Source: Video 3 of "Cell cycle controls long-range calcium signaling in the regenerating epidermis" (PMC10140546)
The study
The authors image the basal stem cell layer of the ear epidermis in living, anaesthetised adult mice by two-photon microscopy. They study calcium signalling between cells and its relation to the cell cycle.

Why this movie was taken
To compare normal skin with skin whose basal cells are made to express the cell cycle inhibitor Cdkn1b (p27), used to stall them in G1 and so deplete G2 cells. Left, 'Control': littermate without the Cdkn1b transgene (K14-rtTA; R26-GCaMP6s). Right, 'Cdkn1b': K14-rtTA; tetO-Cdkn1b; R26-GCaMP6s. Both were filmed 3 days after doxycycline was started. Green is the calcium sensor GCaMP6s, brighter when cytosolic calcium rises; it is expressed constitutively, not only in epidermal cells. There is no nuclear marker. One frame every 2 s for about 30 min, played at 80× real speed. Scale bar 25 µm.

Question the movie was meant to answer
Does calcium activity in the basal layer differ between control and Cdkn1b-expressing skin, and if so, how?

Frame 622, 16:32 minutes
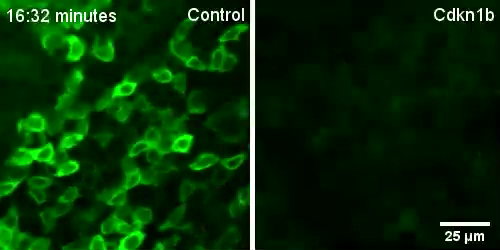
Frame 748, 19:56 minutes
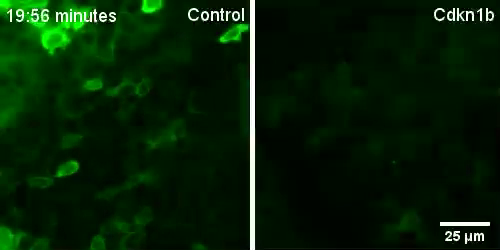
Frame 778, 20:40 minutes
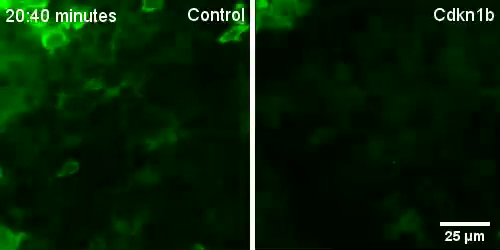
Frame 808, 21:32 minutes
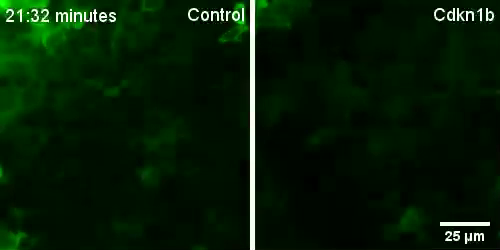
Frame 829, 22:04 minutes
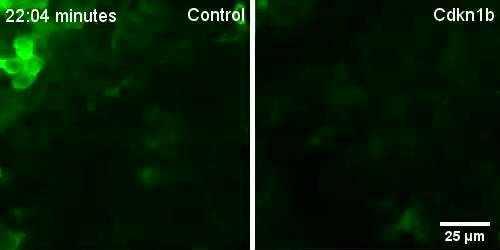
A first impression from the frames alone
The site of a separate focus in the field-wide event later fires three more times on its own. Seen: around 13:10-13:38 a group lights up in the lower right corner, away from the main front. At nearly the same place a group fires at 25:48, again near 27:31 and again near 29:07, at intervals of about 103 and 96 s. The notes treat the early focus and the late group as unrelated. Their shared position suggests a fixed, easily triggered or pacemaker-like patch (inference) that can be swept into a larger event or act alone. The late intervals are close to regular, but there are only two of them.

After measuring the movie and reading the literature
One skin cell cluster fires repeatedly
In one recording of living mouse skin, a small patch of stem-layer cells lights up with calcium during a wave that crosses the field and again three times about 13 minutes later, with one cell active all four times and a varying set of neighbours, but the patch touches the edge of the picture, so where the signal starts is unknown.

Two limits come first. The patch is cut by two borders of the picture, so where its signal starts cannot be tested. And the later events are not full repeats of the first.

Basal skin cells signal singly, in small neighbourhoods, or in rare broad waves. In this control field the lower right corner is silent, steps up at 13:10 during a broad wave, recovers, and steps up at 25:48, about 27:29 and about 29:09. The site is the same in 4 of 4 events: images from 13:10 and 25:48 correlate at 0.98 with no shift. Of six outlined cells, 5, 6, 2 and 4 take part in turn, and one in all four; under a stricter rule none does. The third event is weak, though off the video's key-frame schedule.

The reading that this is a separate focus or pacemaker weakens. Cells lighting along the bottom edge at 768 and 781 s lead up to the patch at 787-790 s, within the scatter of a moving front. The wave covered 70% of the field and late activity overlapped it at that same rate. The patch later fires amid quiet tissue inside the frame, but the cells that rise first are border cells, and all 4 multicell sites with three or more firings in this field and the V6 control touch a border. Two late intervals near 100 s are ordinary: the commonest interval in the paper's own plot is, by eye, about 1.5 minutes.

Repeat firing itself is common. It exceeds every shuffle in 2 of 4 other movies; in wide-field V1, 46 of 56 sites that fired three or more times lie away from borders and follicles. Two control fields show no reliable excess. In this field 2% of activity-matched shuffles reach the observed count, all of it from this one site.

The source paper already shows a three-cell cluster repeating (Fig. 1E), a Cx43-deficient cluster refiring at 01:12, 15:04 and 15:56 (Fig. 4D), and cells firing both in and outside a wave (Fig. S1B). Fig. S5, on this experiment, shows no clusters. An earlier mouse ear study reports clustered and repeated spikes; fly work offers the initiator idea.

Verdict: a real repeat at one site, most likely a locally excitable neighbourhood or the margin of one. What remains new is small: one control cluster followed from a wave into partial local refiring. Cause and origin are untested; a field centred on the patch would decide the origin.

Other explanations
1. Input from outside the frame (about 50%). For: the patch touches two borders; the earliest cells are border cells; after 21 min nearly all other activity is also at borders; in the small fields 4 of 4 sites with three or more firings touch a border (main 1, V6 control 3). Against: 46 of 56 such sites in the wide V1 field do not. Not excluded here.
2. The 13:10 'focus' is just the travelling front (about 60%). For: arrival is about 18 s early against SD 33 s. The wave covered 70% of blocks (1041/1496) and 69% of late-active blocks (169/246) overlap it, which is chance, so shared position alone is not evidence of a special site. Against: the patch appears nearly at once and unlit tissue separates it from the nearest lit cell.
3. Chance reuse of an active area. Against: main 6 pairs versus 1.9 on average when clusters are shuffled only within tissue that was active, 2% of shuffles reach 6. But all 6 pairs come from this one site, so they are not independent, and the site was chosen after seeing it.
4. Drift, saturation or compression: rejected for events 1 and 2; for events 3 and 4 steps are only modestly larger than the largest key-frame jump, yet off the key-frame schedule.
5. A non-epidermal cell or follicle beneath (about 5% as the signal itself): outlines are packed polygons with dark nuclei, but there is no nuclear marker; not excluded as a trigger.

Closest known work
Nearest: PMC10140546 (source, opened in passages and figures). Same: clusters refiring within 30 min (Fig. 1E; Fig. 4D in Cx43 cKO) and cells firing both in and outside a wave (Fig. S1B). Left as new: only that one control cluster is followed through a wave and then through local, partly overlapping firings.
PMC5919969 (opened in passages): mouse ear basal layer, single, clustered and radial spikes; some cells fire several times in 10 min; frequent clustered spikes, rarely seen, near a large oval bright cell. Differs: second-scale spikes, no wave-then-local sequence in the passages read.
PMC8601605 (opened in passages): fly wing disc, initiator and standby cells. Same idea of initiators; differs in organism and is largely a model.
PMC5317010 (opened in passages): fly discs, local spikes and oscillating waves with repeated paths and randomly placed origins.
PMC6312409 (abstract only): periodic gap-junction-dependent waves in mouse cochlea.
PMC10267592 (commentary on the source) could not be opened.

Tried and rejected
Whole group refiring as a unit: rejected for events 3 and 4 (2 and 4 of 6 cells). My first draft's statement that signal steps are 5-10 times the key-frame steps: withdrawn; it fails for events 3 and 4. Uniqueness: the upper right (231-243, 33) also rises 6-7 times, though this is the only one of the multicell sites (14 clusters) that recurs in this field. Wave and late overlap: 69% against 70%, no enrichment. A smaller-area count (75 um2) gives repeats in every panel, including Cdkn1b (10 pairs), so it does not discriminate. V1 and V6 null corrected for uneven activity: 142.9 (max 164) and 5.5 (max 15) instead of 65 and 2.1; observed 609 and 36 still exceed it. Positive example check: V1 sites (618,918) and (776,432) show repeat firing by the same nuclei by eye; site (310,652) is a follicle. Registration of the upper right crop failed and is not used. One script returned nothing and was replaced. Lead-cell constancy was not tested in V1; onset at full frame rate could not be tested.

